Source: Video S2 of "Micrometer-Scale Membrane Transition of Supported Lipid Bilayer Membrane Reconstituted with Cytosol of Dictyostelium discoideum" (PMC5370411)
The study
The authors make a supported lipid bilayer on clean cover glass by letting small vesicles rupture on it, then add cytosol extracted from the amoeba Dictyostelium discoideum and watch the membrane. There are no living cells in the field.

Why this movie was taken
It films a bilayer of the phospholipid POPC alone on flat glass without the bottom-open dish used as a holder in the other experiments (Video S1 is the version with the dish). The cytosol is from AX4 cells co-expressing PH-crac-RFP and PTEN-GFP, and was injected at about 24–30 s. The membrane carries the red dye TexasRed-DHPE, shown here in grey: brighter means more dyed lipid, though RFP from the cytosol may add signal. The supplement says phase contrast, but the methods and frames suggest confocal fluorescence. Single panel, one frame every 6 s, printed clock 0 to 1800 s, field 75.5 × 75.5 µm.

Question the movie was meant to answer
Does the appearance of the bilayer change after cytosol is added on flat glass, and if so how, when and where?

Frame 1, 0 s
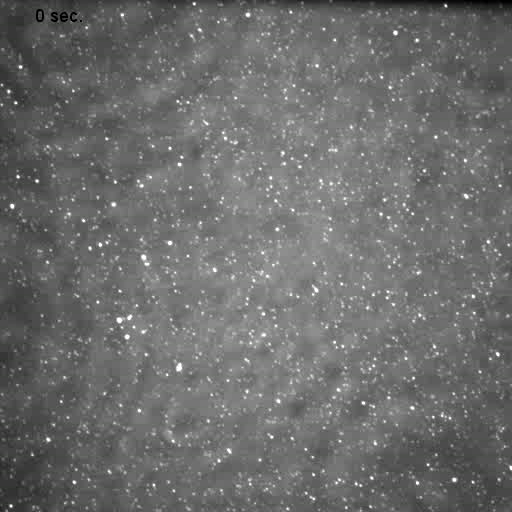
The system is a cell-free membrane: a single POPC bilayer, about 4–5 nm thick, formed when small vesicles ruptured and merged on clean glass. In bilayers of this kind a water film of a nanometre or so separates the lower leaflet from the glass, and POPC, fluid at room temperature, lets lipids diffuse sideways. TexasRed-DHPE travels with the lipids, so its signal reports how much membrane lies at each place.

At 0 s the cytosol has not yet been injected, so this is the baseline. The bilayer appears to cover the glass without obvious holes or sharp borders, giving a nearly continuous dye signal; its gentle large-scale shading may be uneven illumination rather than lipid density. Scattered over it are many bright, mostly near-resolution-limit spots, probably vesicles that adhered without rupturing, or small lipid aggregates. One still frame cannot show whether the lipids are mobile.

The coming injection adds soluble Dictyostelium proteins, including PH-crac-RFP, which binds PIP3 in cells, and PTEN-GFP. Pure POPC offers no phosphoinositides, so specific PH-crac recruitment is not expected. The test is whether other cytosolic components can bind, remodel or remove a plain membrane on flat glass, without the dish.

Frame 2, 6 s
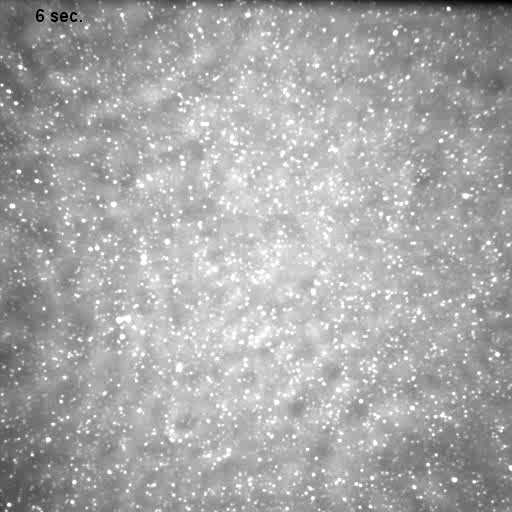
The membrane has probably not changed yet. Cytosol is not due until about 24 s, so this interval still shows the bilayer's own behaviour. The TexasRed signal rises by more than half across the whole field within 6 s, in both the continuous sheet and the spots, with no spreading front. A bilayer cannot gain that much lipid everywhere at once without a source, so a change in excitation, exposure or focus is the likelier cause. Cytosol arriving earlier than stated cannot be fully excluded. The same change would lift faint vesicles into view, so the greater number of spots is not good evidence of new vesicle attachment.

Most of the brightest spots keep their positions, so the sheet has not visibly torn or reorganised. The small dim patches stay put too, but matching dips lie at nearly the same places over a separate bilayer in Video S1, so most belong to the illumination and do not report lipid. A few spots appear to have shifted by up to about a micrometre while close neighbours stayed put. These are probably vesicles loosely held on the membrane, although identities are uncertain across a 6 s gap.

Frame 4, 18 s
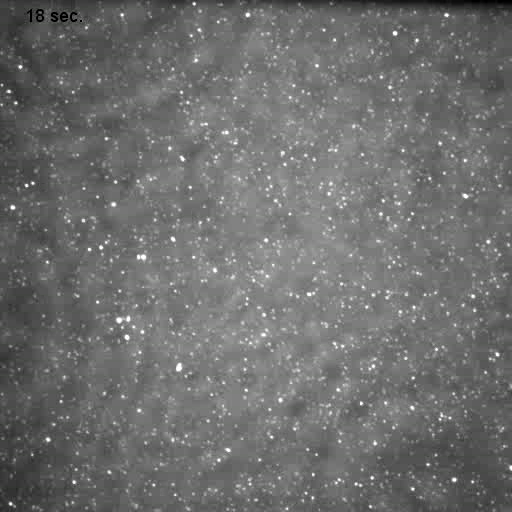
The bilayer is probably still in its pre-injection state, with lipid coverage unchanged and some attached particles moving. The TexasRed signal falls across the whole field, mostly by 12 s and further by 18 s, in both sheet and spots, without a front, holes or folds. This reversal weakens any reading of the earlier rise as lipid gain. Changing excitation or exposure could explain both, with photobleaching perhaps adding to the fall. Many faint spots drop from view as the signal dims, so their loss is not good evidence that vesicles detached or fused.

The brightest spots make better markers. A large elongated one stays fixed, while a few others shift by roughly a micrometre or less in different directions, and two close neighbours appear to change their orientation. Bulk flow would carry them together, so these are probably vesicles or lipid aggregates wandering on loose attachments beside firmly pinned ones. Their motion is therefore part of the baseline and cannot by itself signal a cytosol effect.

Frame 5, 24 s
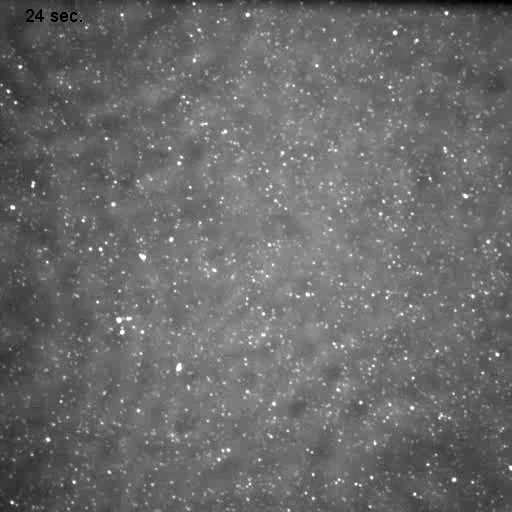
The bilayer shows no response to cytosol at the start of the stated injection window. The TexasRed signal of the sheet is nearly steady from 18 to 24 s, with no advancing front, new hole or fold. About nine in ten of the brightest attached particles keep their places, so nothing has yet swept the surface. Either cytosol has not reached this area or its proteins have had too little time to act visibly.

A few attached particles keep jostling. One bright spot in a small cluster moves about 1 µm toward its neighbours, and a close pair draws together and tilts, while the large elongated particle stays fixed. A vesicle about 100 nm across, free in water, would typically wander about 10 µm in 6 s, so these are probably tethered or dragging on the membrane. The pair may only overlap for now, so this is not evidence of fusion.

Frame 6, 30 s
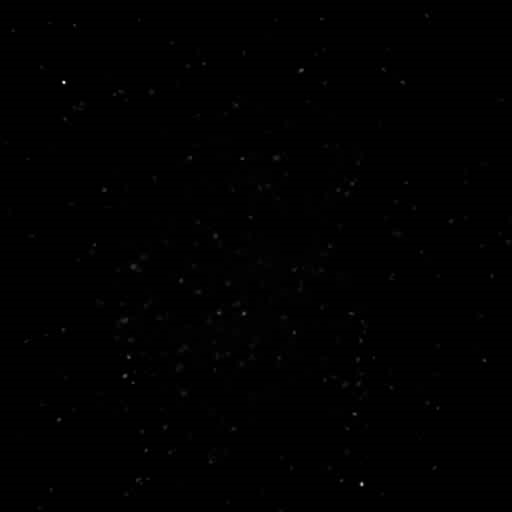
The bilayer has probably dropped out of the imaging plane rather than out of existence, as cytosol is injected. Between 24 and 30 s the sheet's TexasRed signal falls almost to nothing across the field, leaving only a very faint central haze, with no advancing hole, torn edge or fold. Pipetting can push the glass or chamber by micrometres, enough for confocal sectioning to exclude a membrane 4–5 nm thick. Interrupted excitation or detection is the main alternative. Quenching or wholesale stripping by cytosol cannot be excluded, but would have to be nearly complete everywhere within 6 s.

Sparse, weak spots remain, and the brightest do not clearly match the brightest attached particles at 24 s, so simple dimming is less likely. They may be vesicles or aggregates suspended above the membrane, some perhaps dislodged by the flow. Whether the bilayer is intact can be judged only if its signal returns.

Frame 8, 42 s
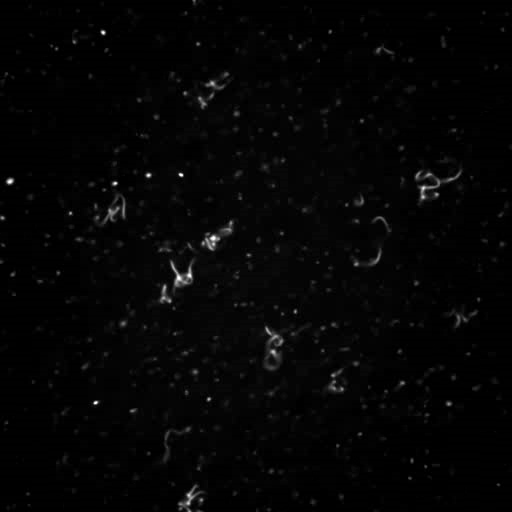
Dyed membrane is now appearing as long, thin, curved strands, the first candidate response to cytosol. At 36 s a few hooks and rings about 2–3 µm across stand out among the spots; by 42 s more numerous loops, tufts and arcs reach several micrometres. At least two seem to enlarge in place: a ring becomes a tangle, and a short smear becomes a loop with a protruding strand. This suggests growth from anchored sites, although another hook has no later counterpart, so some strands may drift or move out of focus.

These are probably lipid tubules. Cytosolic proteins might bend the exposed leaflet or weaken its hold on glass, or injection flow might pull tubes or peel strips. Actin could help, but is unlabelled here.

The flat sheet's signal has not returned. Visible strands make continued interruption of excitation or detection unlikely, but lost focus and membrane removal remain unresolved.

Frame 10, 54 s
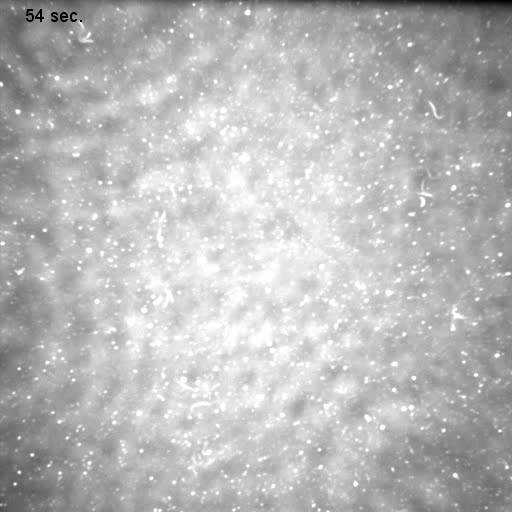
The bilayer has probably survived the injection, but most of the vesicles that sat on it before have not kept their places. The TexasRed background rises slightly by 48 s, then floods the field by 54 s along with hundreds of spots. Lipid could hardly re-cover the glass evenly in 6 s, so a return toward focus is likelier, perhaps with changed exposure. PH-crac-RFP in solution may add haze, so an intact sheet is not proven. Only about 15% of the brightest particles from 24 s have a counterpart at the same spot (3% would by chance), and no sideways shift of the field explains the loss. The injection flow, or cytosol, has probably released or displaced most attached vesicles. The cloudy mottling over the sheet matches the pattern over a separate bilayer in Video S1, so it is largely optical and says little about lipid.

Several strand clusters keep their sites from 42 to 54 s while changing shape, as expected of flexible tubules anchored to the bilayer. A ball of loops seen at 48 s is only a small hook at the same place by 54 s, and a long arc present at 42 s is largely lost by 48 s. Strands may be retracting, waving out of focus or breaking. The brighter sheet hides faint ones, so their apparent scarcity at 54 s does not show a real decline.

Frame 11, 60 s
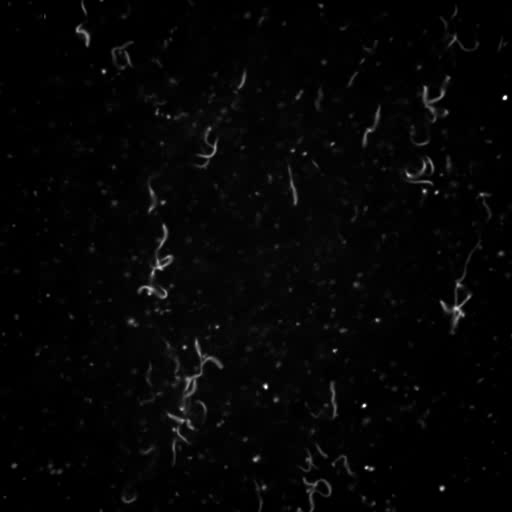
Membrane tubules now probably rise from the bilayer into the cytosol above it, at many scattered sites. Between 54 and 60 s the sheet's TexasRed signal almost vanishes again, and most of its bright spots have no match. Branched tangles, hairpins and strands come into clear view, several spanning 5-10 µm. A focal shift to just above the sheet explains this better than stripping, since the signal already returned once after a similar loss.

Several tangles sit where short hooks lay at 54 s, including a star-shaped one with a long, thin strand leading away. This supports persistent anchoring; the earlier shrinkage of a ball to a hook may have been largely a change of plane. Some tangles now look larger than at 42 s, so growth is likely, but its rate cannot be measured across shifting focus.

Several strands and chains share a rough direction, perhaps from flow or aligned weak points in adhesion. Protein-driven bending and mechanical pulling both remain possible.

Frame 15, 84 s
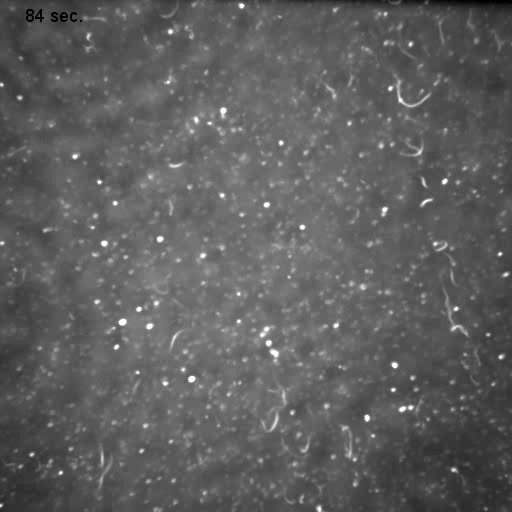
The tubules are behaving as flexible, partly tethered membrane strands that bend and rearrange within seconds, and net growth is not evident. Near the star-shaped tangle, strands recur at each time point but change shape, supporting a lasting attachment there. Elsewhere the branched tangles seen at 60 s give way to simpler strands by 66 s, one open loop at 72 s and scattered pieces by 78 s. These could be strands waving out of focus, detaching or drifting, so the earlier inference of persistent anchoring does not hold for every tangle.

The bilayer's TexasRed signal returns modestly by 66 s, stays low through 78 s, then rises strongly by 84 s together with many spots. Two bright particles hold position from 66 to 84 s, so they are probably pinned at the membrane. Renewed focus near a largely surviving sheet fits best, although RFP in solution or changed exposure could contribute. Fewer conspicuous strands at 84 s therefore do not establish retraction.

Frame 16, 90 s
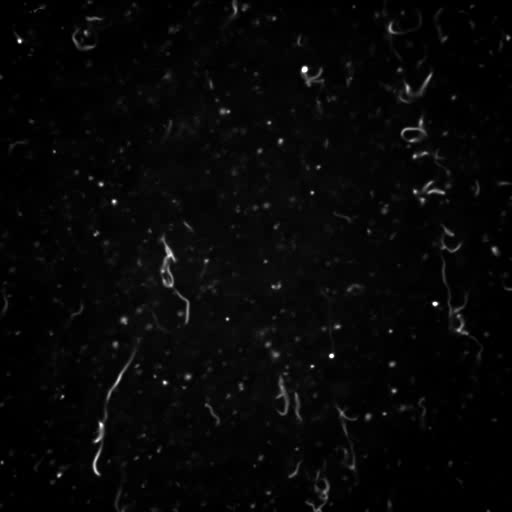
The bilayer still carries its tubules, and several keep their attachment sites while their free parts bend and reach into the fluid. A chain of loops and strands recurs at 84 and 90 s: its U-shaped arc becomes more angular, and the strand lower down gains a visible side branch. The chain could be one long tubule weaving through the plane, or many rooted along a line of weak adhesion.

The sheet's TexasRed signal vanishes again, but this time many bright pinned particles remain in place as dim, blurred spots. That strongly favours a focal plane just above a surviving membrane, over stripping or lost excitation.

Strands of roughly 14 and 20 µm now stand out where only short pieces were visible at 84 s. Most of that length was probably already present out of focus, so 6 s growth cannot be claimed. One faint strand ends at a bright particle, perhaps a tethered vesicle. Protein-driven bending and flow remain undistinguished.

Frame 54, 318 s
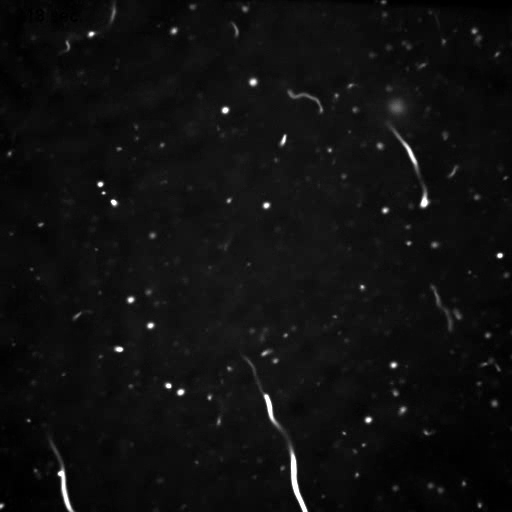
The tubule population is shifting from many short, thin tangles to fewer, longer and brighter strands, and one long strand already collapses. At the site of the loop tangle seen at 90 s, a nearly straight strand about 30 µm long stands by 204 s, suggesting that slack membrane was drawn out from there. Its lower end then lets go and withdraws about 14 µm by 216 s, leaving thin tubules at the old site. By 222 s blurred membrane curls beside the root of another strand, and at 228 s a round body nearly 3 µm across has replaced it. The freed strand has probably balled up, as membrane tension would favour once its anchor failed. The body drifts several micrometres and repeatedly blurs and sharpens, so it probably hangs above the glass.

The second strand keeps its root from 216 to 318 s, while its other end bends and fades, probably rising out of the plane. Thickened tubules, bundles or folded membrane could explain the brightness. The thick strand beside the field's edge looks longest near 204 s and shorter later; tilt could cause this. Lingering flow may straighten strands, with cytosolic proteins perhaps loosening the lipid.

The sheet stays dim. Many small pinned particles dim and broaden with it, which favours focus lying above the membrane, but larger ones stay sharp, so some lipid loss remains possible.

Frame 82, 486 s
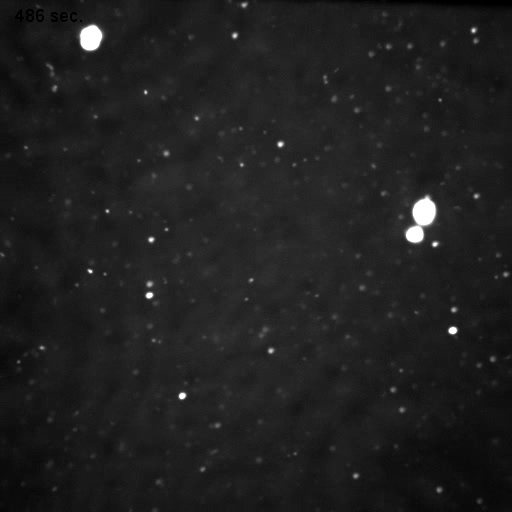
The long lipid strands now collapse into compact bodies one after another. The strand rooted beside the round body swells at its root into a small ring by 372 s, suggesting a hollow vesicle or coiled tubule. Its visible length falls from about 13 µm at 318 s to roughly 6 µm at 402 s, while the round body beyond its free end sharpens and approaches. This body was probably tethered and reeled down toward the glass. By 438 s the strand has thickened into a rod, and by 456 s an elongated body has replaced it, which rounds to about 4 µm by 486 s. Its companion touches it, without visible fusion.

A second strand shortens onto its own pinned root by 390 s; a body appears at that root at 396 s and is over 3 µm across by 414 s. The thick strand at the field's edge becomes bent and wavy from 348 s, so it has probably gone slack. Its tip then withdraws about 11 µm between 396 and 426 s, and it is gone by 432 s, its destination unseen.

Membrane tension and bending energy probably drive this once stretching flow or protein support weakens. A single thin tubule holds too little lipid for such large bodies, so bundles or the sheet may contribute.

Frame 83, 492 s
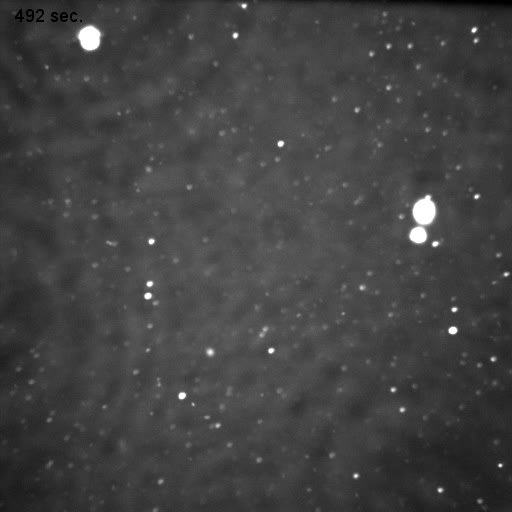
The flat bilayer probably still covers much of the glass while the retracted lipid persists as compact bodies. Between 486 and 492 s the sheet's TexasRed signal roughly doubles across the field without a front, and many blurred, fixed particles sharpen in place. Focus moving down toward a surviving membrane explains both better than lipid spreading back within 6 s, although haze from RFP could add signal. The sheet's coarse mottling cannot show whether lipid was lost, because much the same pattern lies over a separate bilayer in Video S1 and is therefore largely optical. No hole is visible.

The large bodies show no clear growth or further collapse. The smaller of the neighbouring pair shifts by about 0.5 µm beside its fixed partner and keeps a separate outline, so it is probably loosely tethered and not fused. The larger keeps a small protrusion, perhaps a tubule remnant or attached vesicle.

Several small sharp spots vanish and others appear, as expected of vesicles or fragments drifting in the fluid.

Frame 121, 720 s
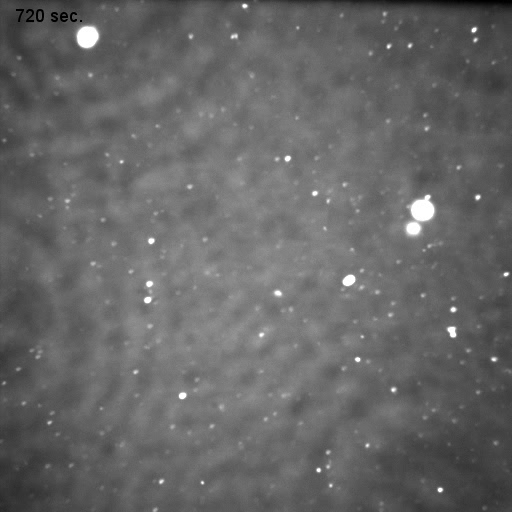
The lipid has settled into compact bodies, and no long tubule regrows, so the dramatic strand phase appears over in this field. The larger body of the neighbouring pair rounds from an oval by about 570 s and then holds at roughly 3.4 µm, as membrane or interfacial tension would favour. Its smaller companion swings about 1 µm around it by 528 s and blurs by 684 s, probably lifting out of the plane; they remain separate after more than four minutes in contact, so fusion is evidently not favoured.

Dyed lipid is still carried through the fluid. An elongated body about 2 µm long comes into view by 636 s and travels roughly 27 µm by 720 s, about 0.3 µm/s, nearly always in the same direction while it rotates. Such steady progress points to a slow current rather than free wandering, and the steps become shorter after about 690 s, as if the body were sinking toward the membrane or beginning to catch on it. One particle creeps 1–2 µm by 570 s and then stays put, suggesting slipping and re-tethering.

The sheet's TexasRed signal repeatedly falls and recovers, which supports changing focus or exposure over a surviving bilayer. Its higher level at 720 s does not prove lipid gain.

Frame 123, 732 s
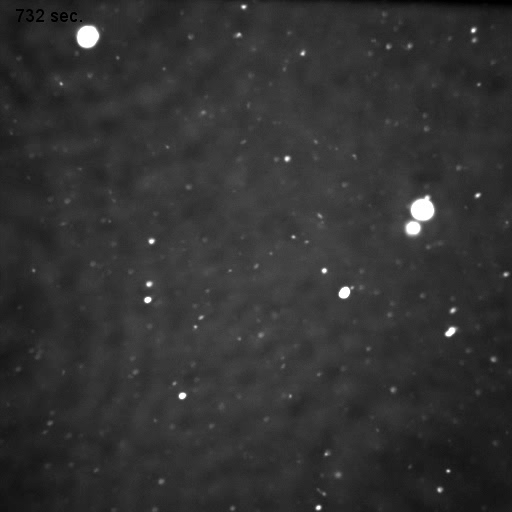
The compact lipid bodies persist, and loose lipid above them still drifts with a slow current, so no active remodelling is needed. The elongated 2 µm body shifts about 1.2 µm by 726 s and 0.7 µm more by 732 s, changing orientation at each step. Both steps continue the heading it has held for more than a minute, which random thermal motion would not maintain, but they are shorter than its earlier ones. Free diffusion alone would typically move something this size about 2 µm per 6 s in a random direction, so it is probably carried along while dragging near the membrane. A two-lobed particle instead turns almost in place, as two vesicles sharing one tether might. The neighbouring pair remains separate, and no tubule regrows.

The sheet's TexasRed signal falls in two steps, by about half. Many pinned particles stay in place but dim and blur, while small sharp spots appear among them. That fits focus rising into fluid carrying vesicles or fragments, with no sign of the bilayer tearing or peeling.

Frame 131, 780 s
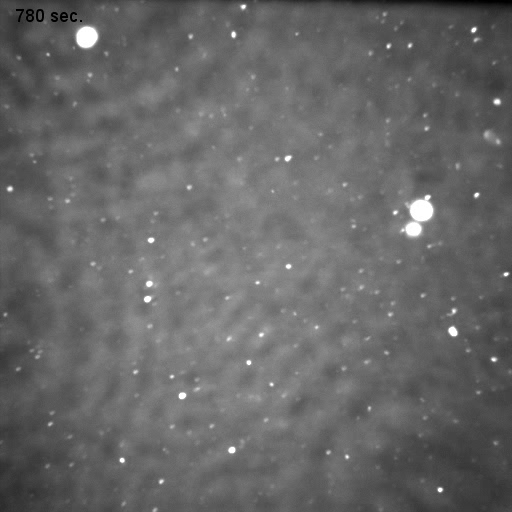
The remodelled membrane stays quiet while loose lipid above it is carried away by a slow current. The elongated body advances only about 0.7 µm by 738 s, then speeds up and blurs: a body that is probably the same one travels roughly 16 µm by 774 s, still on its earlier heading, and is not seen at 780 s. Diffusion alone would typically carry a 2 µm object 5–6 µm in that time. At 774–780 s, bodies entering near the field's edge shift 2–3 µm in much the same direction, supporting a shared current. The body probably broke free of the membrane's drag and rose into faster fluid.

The two-lobed particle keeps reorienting in place, as a tethered object would. The neighbouring pair remains unfused, though small particles now lie beside both members. No tubule regrows.

The sheet's TexasRed signal rises by about 60% between 774 and 780 s as pinned particles sharpen and brighten in place, which fits refocusing on a surviving bilayer. The mottling also keeps its pattern, but it is largely optical and does not itself show that the lipid is intact.

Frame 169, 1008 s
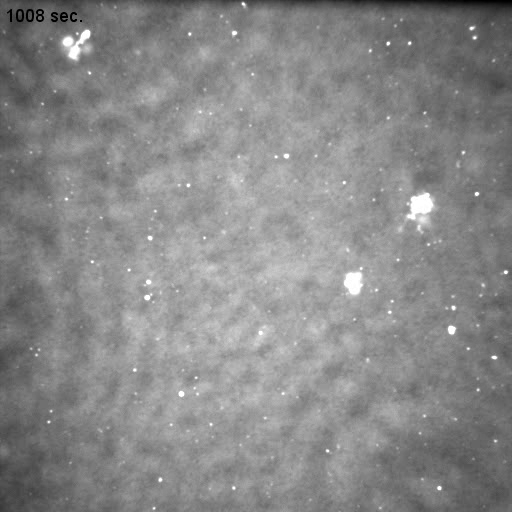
The compact lipid bodies suddenly break their round form and become lobed clusters, so I was wrong to treat them as a settled end state. The two largest, about 55 µm apart, are smooth at 864 s and both lumpy at 870 s, one time step later. Their smaller companion is still round at 870 s and lobes by about 888 s. By 1008 s one body is a loose group of lobes 1–2 µm wide, and the other bears small buds and short projections.

Such synchrony suggests a shared trigger or a common threshold. Osmotic shrinkage could leave excess membrane that buds; cytosolic proteins or lipases, or light damage to the dyed lipid, might also destabilise it. A body in Video S1 breaks up in the same abrupt way at 354–360 s, so the event is not peculiar to this preparation.

The companion separates without fusing, travels about 12 µm and slows by 1008 s. Residual flow probably carries it until it re-attaches. A thin, straight thread about 11 µm long stands from the looser cluster at 924 s and has left the focal plane or retracted by 930 s, so tubules can still be drawn out.

The sheet shows no holes. Its coarse mottling is largely optical, but a finer static grain begins to strengthen within it, possibly the first real change in the sheet itself.

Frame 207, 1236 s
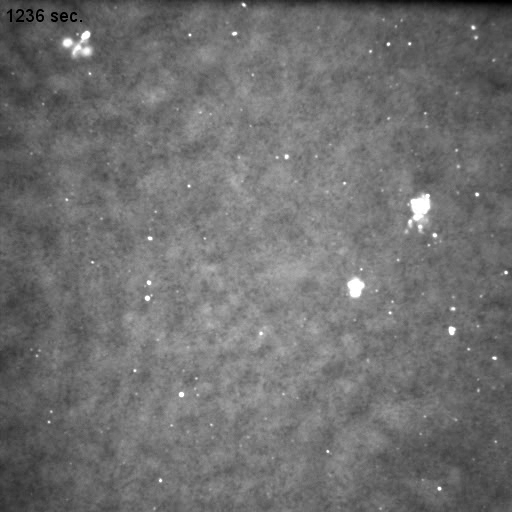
The lipid bodies stay broken into lobes and keep rearranging, but fragmentation goes little further, so the break-up seems to have slowed. Two lobes of the looser cluster hold their places while the lobes between them shift and sharpen, as joined or tethered vesicles would. The largest body keeps a solid core above a fringe of small beads that changes between time points. A bright bead beside it at 1236 s could be shed from the body or newly arrived. Adhesion or membrane necks probably hold the lobes together.

The former companion ends less than 1 µm from its place at 1008 s while its lobes reorient, supporting re-attachment after its drift. A long-pinned particle is lost at about 1134 s while close neighbours stay sharp, so it probably detached. Other particles appear briefly, as drifting vesicles would.

The sheet itself slowly changes texture. A fine pattern of dark and bright specks grows about one and a half times stronger and repeats at the same places from one time point to the next, so it is real structure and not noise: perhaps small lipid-poor spots, or patches altered by bound protein. That the specks stay put for a minute means they are pinned. An oval patch about 5 µm wide also begins to stand out. There is no resolved hole. The overall TexasRed signal fluctuates and ends lower, which bleaching or focus could explain.

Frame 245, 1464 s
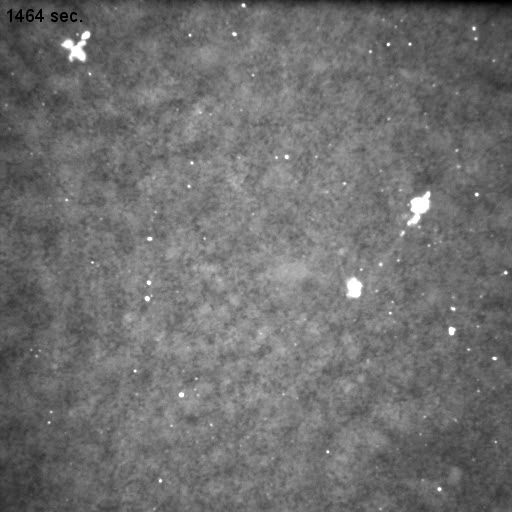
The lobed lipid bodies are slowly pulling their loose parts into connected arms, and the largest probably carries a new thin strand. Its fringe of separate beads narrows into one thick arm by 1428 s, while a short projection grows on its opposite side. From about 1284 s a faint line extends beyond the arm toward the former companion, and by 1464 s beads mark it over about 7 µm. It recurs along the same line for three minutes, so it is probably a lipid tubule, drawn by residual flow or by the bodies moving apart; it cannot be followed all the way to the companion. The bead beside this body at 1236 s is not seen at 1242 s, so it either rejoined the mass or drifted off.

In the looser cluster, the lobes draw into a joined cross, as adhesion would favour; fusion cannot be resolved. The companion only reshapes in place.

Pinned particles continue to be lost singly: two by about 1300 s and another, nearly, between 1386 and 1428 s, while neighbours stay sharp, so they probably detached or ruptured.

The sheet's fine dark and bright specks keep strengthening at fixed places but have not opened into holes, and the oval patch grows clearer. The coarse mottling is largely optical and does not report the lipid.

